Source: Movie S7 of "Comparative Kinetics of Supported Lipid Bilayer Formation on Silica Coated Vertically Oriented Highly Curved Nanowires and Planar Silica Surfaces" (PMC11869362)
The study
The authors film lipid vesicles adsorbing from flow in microfluidic channels, on vertical nanowires or on flat glass, to study how surface curvature affects bilayer formation. The system is cell-free.

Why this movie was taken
It is the nanowire half of a pair; the other movie shows planar silica. Hexagonally arranged, vertical silicon nanowires with 10 nm silica (radius of curvature about 60 nm) are seen end-on by epifluorescence. POPC vesicles (mean diameter about 118 nm) containing 1% Cy5-DOPE lipid were first adsorbed at low coverage (below 1 per µm²); unlabelled vesicles were then delivered continuously from t = 0. The nanowires guide light, so Cy5 on a wire appears as a bright spot at its tip; wires without dye are dark. Single panel, greyscale, 1 s per frame, no printed clock; whether the first frame is exactly t = 0 is not stated. Scale bar 10 µm.

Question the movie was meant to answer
How does the Cy5 signal on the nanowires change, in time and space, while unlabelled vesicles are added?

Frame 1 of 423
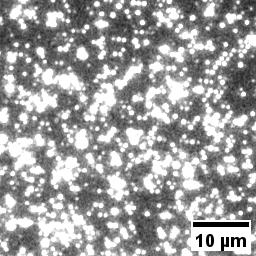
The system is a cell-free model of how lipid vesicles become a continuous membrane on a curved surface. Each POPC vesicle is a closed bilayer that sticks to hydrated silica. Adhesion flattens and strains it, and if the membrane ruptures it opens into a supported patch whose edges can recruit and rupture further vesicles. On flat silica, vesicles often have to crowd to a critical coverage first; wrapping a wire of about 60 nm radius changes the balance of adhesion and bending. By simple geometry, one average vesicle holds enough bilayer to sleeve only about 0.1 µm of wire.

Cy5-DOPE marks the lipids deposited beforehand, so the unlabelled vesicles arriving next can be followed only through what they do to that dye. If they link labelled membrane into a larger fluid bilayer, Cy5-DOPE should diffuse along wires and onto neighbouring ones, diluting as it goes.

For now the labelled lipid is localized: many single wires shine, others nearby are dark, and some bright wires merge into clusters, probably from neighbouring loaded wires or vesicle aggregates. No long-range mixing is evident. Because light guiding collapses each wire's dye into one spot, and many spots are saturated, this frame cannot separate intact vesicles from isolated ruptured patches.

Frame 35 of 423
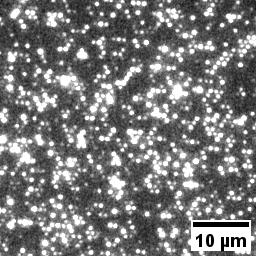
The labelled lipid stays on the wires it started on, so over about 34 s the arriving unlabelled vesicles have not visibly joined these deposits into a shared membrane. The same wires remain lit and dark regions stay dark. A fluid bilayer bridging wires should instead brighten dark neighbours as donors dim.

What does change is a gradual, field-wide loss of Cy5 signal, with no front or local starting point. Photobleaching is the simplest explanation. Spreading along one wire should change its guided signal little, since light from along the wire is gathered at the tip; detachment should remove spots abruptly, though some lipid loss cannot be excluded. As glare recedes, many clusters resolve into separate wires, favouring neighbouring loaded wires over vesicle aggregates there; a few remain merged.

Unlabelled vesicles are probably already adsorbing, and may even be rupturing into isolated patches, but the dye cannot report this until membranes connect.

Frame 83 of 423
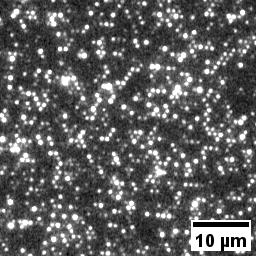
The labelled membrane still has not joined into a shared bilayer, but the loss of Cy5 is no longer the only change. Most deposits keep fading in place and merged clusters resolve into rows of single wires, as continued photobleaching would produce. Against that decline, scattered wires gain signal: roughly 60 of about 2,000, each typically within a second or two. A small group in the lower central field flares near frame 80, another above centre a few seconds earlier, and near the scale bar a third wire lights beside a bright pair and stays lit.

Bleaching cannot brighten a wire. Labelled vesicles left in the flow, or lipid released and recaptured, could land on these wires. Alternatively, a vesicle may rupture and bring its dye closer to the wire, improving light coupling, or membrane may bridge close neighbours. The abrupt onsets, scattered sites and lack of an expanding front favour local arrivals or conversions over connected bilayer growth, though the dye cannot separate them.

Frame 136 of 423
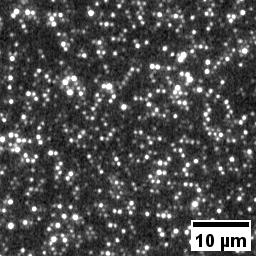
Labelled lipid is now changing state on single wires, but not visibly passing between them. About a hundred sudden gains occur in this interval, each finished within a second or two and then held for many seconds, while adjacent wires hardly change. Right of centre, a dim wire jumps to high signal near frame 122 and an adjacent one does the same about 13 s later. The first keeps its signal and an older bright neighbour falls only slightly, so this looks like two separate events, not one deposit splitting.

Gains next to a losing wire are about as frequent as chance predicts. One pair on the left does swap almost its whole signal near frame 86, as an intact vesicle moving between wires might.

A second change is that scattered wires begin to flicker strongly from second to second; about 60 to 85 now do, without flickering in opposition to their neighbours. Dye roaming a small ruptured patch on or around one wire, moving in and out of good light coupling, would do this; Cy5 blinking or a loosely held vesicle could too. The rest of the field keeps fading, with abrupt drops as well as bleaching. These wires stand about 1 µm apart, so any patches are probably still too small to bridge them.

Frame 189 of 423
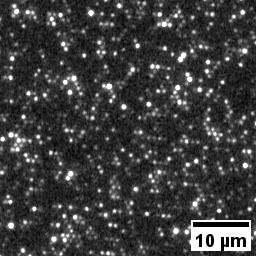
Most labelled lipid still stays on the wires it occupies, while single deposits keep jumping, flickering or dropping out as unlabelled vesicles arrive. About 90 sudden gains and some 240 abrupt drops occur in this interval, scattered over the field, and about a hundred wires flicker strongly. The flickering wires are no more clustered than chance, so if they mark ruptured patches with mobile dye, each patch probably serves one wire.

Sharing remains possible at a few places. Right of centre, one wire of a dim row falls to a lower level between frames 153 and 161 and the next rises a few seconds later; the row looks more even mainly because its bright members fade. Across the field, gains beside a losing neighbour are no commoner than chance.

In the lower central field, one lit wire flares at frame 153 and decays by frame 189, consistent with a vesicle arriving or rupturing and its lipid then bleaching or leaving. Near the right edge, another jumps at about frame 137 and stays bright, so its lipid has not joined a larger patch, though saturation could mask slow loss.

In the paired planar movie comparable jumps are rare. That favours events specific to wires, such as capture by the wires or rupture that improves light coupling. No front has appeared.

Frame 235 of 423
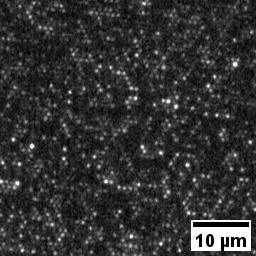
The isolated deposits now join a connected fluid bilayer, in an abrupt collective step that sweeps across the field. Until about frame 218 the labelled lipid mostly stayed on its wires. Then the fixed pattern breaks up first along the right side at about frames 220–221, in mid-field near 225 and at the left edge near 228–229, an advance of about 6 µm/s. Behind it, bright wires dim and many formerly dark wires glow weakly.

Bleaching cannot move like this. Detachment would dim donors without lighting neighbours, yet the summed wire signal falls only a few per cent, although saturation hides part of the donors' dye. Lipid diffusion alone could not cross 45 µm in 8 s either. The moving boundary therefore probably marks vesicles rupturing or patches linking, with dye following locally. Unlabelled vesicles had probably filled the surface unseen; rupture may propagate from patch edges, or coverage may reach its threshold first on one side.

Some sites flare during the step. Upper right of centre, a cluster lights at frame 224 and by 227 is a halo about 5 µm across, as dye released into fluid bilayer would spread. At the upper left, another flares at frame 222, several seconds before the front, and persists until it arrives, so it is probably a local vesicle event. A few bright spots that remain may be late arrivals or lipid that has not mixed.

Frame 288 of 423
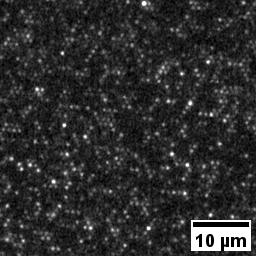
The connected bilayer now behaves as a fluid: Cy5-DOPE keeps wandering from wire to wire, so the pattern of lit wires is reshuffled almost completely at each look about 9 s apart. Before the collective step, deposits stayed on their wires for tens of seconds. Now most wires brighten and dim within a few seconds across the field while the overall signal stays low, with no front. The spread of brightness between neighbouring wires gives an apparent diffusion coefficient of roughly 0.5 µm²/s. POPC bilayers on flat silica have given 1.5–2 µm²/s [PMC5521307], so excursions up the wires or brief pauses probably slow lateral travel. Even so, a lipid could cross about four wire spacings in 9 s.

Each lit wire is probably a chance encounter with a few unbleached dyes, whose signal the wire gathers at its tip; Cy5 blinking and camera noise add flicker.

Some sites resist the mixing. Three very bright wires, right of and below centre, at the upper edge and in the upper right, stay lit throughout, and others hold signal for 10–60 s. They probably hold unruptured vesicles or lipid pinned at defects, within a membrane that is otherwise mobile.

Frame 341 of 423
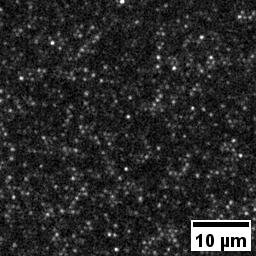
The bilayer remains connected and fluid, and Cy5-DOPE keeps diffusing through it with no return to fixed deposits. Most lit wires change between looks about 9 s apart, and no front or dark barrier forms, so the dye gives no sign of a further structural step.

Brief groupings occur below and right of centre: a curved chain of wires several micrometres long at frame 297, short rows at 302 and a compact group about 3 µm across at 306. Each fades within a few seconds. At the mobility seen here a lipid covers only about 1–1.5 µm in a second, so one dye is unlikely to light a long chain in a single exposure. Several dyes, perhaps released together from a trap or a late vesicle, or chance alignment are more likely.

The long-lived sites behave differently from one another. The upper-edge wire goes dark near frame 290, so its trap or vesicle emptied or bleached. The one right of and below centre dims near frame 292 but is lit again, more weakly, after about 323. The upper-right wire stays lit throughout, and another right of centre for most of the interval. A new wire at the upper edge lights at about frame 315. Immobile or repeatedly visited sites therefore persist in a bilayer that mostly mixes. The field looks slightly dimmer, probably from bleaching, because mixing only redistributes dye.

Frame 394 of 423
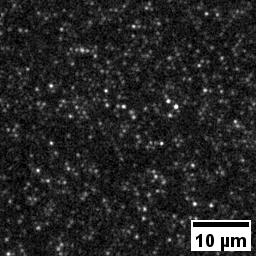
The connected bilayer has probably settled into a steady fluid state, with Cy5-DOPE still exchanging among wires. Most bright wires at one look are dark about 9 s later, including the upper-edge wire that lit late in the previous interval. A row of about five wires upper left of centre and a bright trio right of centre at frame 394 were both absent at frame 385, as expected if mobile dyes meet by chance during an exposure.

Trapping has not vanished, however. The upper-right wire that stayed lit earlier remains mostly lit, though weaker, and a few other wires hold signal for 20–30 s before darkening. Lipid pinned at defects or in unruptured vesicles could do this, so the membrane is fluid overall but not uniform.

No region stays bright or empty, which argues against large isolated patches. At the mobility measured after the collective step, the roughly 160 s since then would let lipids range over nearly 20 µm. Unlabelled vesicles may still be arriving, but in other work POPC vesicles adhere poorly to a finished POPC bilayer, so growth has probably largely stopped. Slow bleaching probably continues, but any dimming here barely exceeds the flicker.

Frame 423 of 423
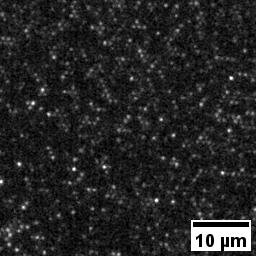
The connected bilayer stays fluid to the end of the movie, with Cy5-DOPE still moving among wires and no new structural step. Most bright wires are replaced between looks about 5 s apart, and no front, dark barrier or return to fixed deposits appears.

The clearest exception is a wire above centre that switches on at frame 396, becomes the brightest in the field, and goes out by frame 418. It dims in between, and at those moments wires beside it light up. A late labelled vesicle that landed and then fused or left fits its high signal better than one trapped dye, and the lit neighbours suggest some lipid escaping into the bilayer. The long-lit upper-right wire fades near the end, while two wires on the left hold signal for the last 10–15 s, so short-lived traps continue.

Overall, labelled lipid stayed largely confined for over 200 s, with single wires jumping or flickering, then dispersed in about 10 s as a boundary crossed the field, and remained mobile. That suggests unlabelled vesicles built separate patches or crowded unseen until the membrane connected, though the dye reports connection rather than the first ruptures. The persistent mixing argues for a bilayer continuous across wires and floor, but small holes would escape detection.

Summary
Adhesion to silica strains POPC vesicles. When they rupture they become supported patches that can link into a fluid bilayer, where Cy5-DOPE diffuses and reports connection. At first the labelled lipid stayed on separate wires and faded slowly, probably mostly by photobleaching. From about frame 40, scattered single wires jumped in brightness within a second or two, and about a hundred came to flicker strongly, suggesting vesicle capture or rupture one wire at a time; transfer between neighbours was no commoner than chance. At about 219–229 s (frames 220–230) the fixed pattern broke up in a boundary that crossed the 45 µm field from right to left at about 6 µm/s, while the summed wire signal stayed nearly constant. Unlabelled lipid had probably filled the surface unseen, until rupture or merging of patches connected the membrane. Until the end the lit wires kept changing, with an apparent lateral diffusion of roughly 0.5 µm²/s, although a few wires held dye for tens of seconds. The dye marks connection; the first ruptures and complete coverage remain unseen.

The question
The Cy5 signal first stays localized and declines slowly, with abrupt gains and losses on single wires, then loses its fixed pattern in a right-to-left sweep and becomes dim, widespread and changeable. Frames 1 and 83 show localized deposits; frames 220–230 show dispersal; frames 341 and 423 show the dispersed state. The movie answers timing and direction clearly. Saturation, bleaching and uneven light coupling prevent a lipid budget; dye on the floor, poorly guided, may add to the dimming. In the paired planar movie the labelled spots also stay put and then disperse over about 10 s (frames 149–159), but from several places without one direction, and sudden gains beforehand are far rarer. Start times may differ, so the two delays should not be compared directly.

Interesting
First, single wires jumped and then flickered (frames 40–218) without visibly sharing lipid. Each may be a vesicle rupturing onto one wire, freeing its dye to move in and out of good coupling; late captures and Cy5 blinking are alternatives. Confidence is moderate that the events are real and wire-specific, low for the cause. Two-colour lipid and vesicle-content dyes would separate rupture from arrival, and photobleaching recovery on single wires would test mobility.

Second, the boundary crossed the field faster than lipid could diffuse that far. Rupture may propagate from patch edges, or vesicle coverage may reach its threshold first on one side. Confidence in direction and speed is high, in the cause low. Reversing flow and filming a wider field, with a trace of label in the later vesicles, would distinguish them.

Third, a few wires stayed lit after connection, one in the upper right for about 180 s and a very bright one from frame 396 to 417. These may be defects, unruptured vesicles or late labelled arrivals. Confidence that they persist is high, in their nature low. Single-dye tracking at lower labelling, followed by electron microscopy of the same wires, would test this.

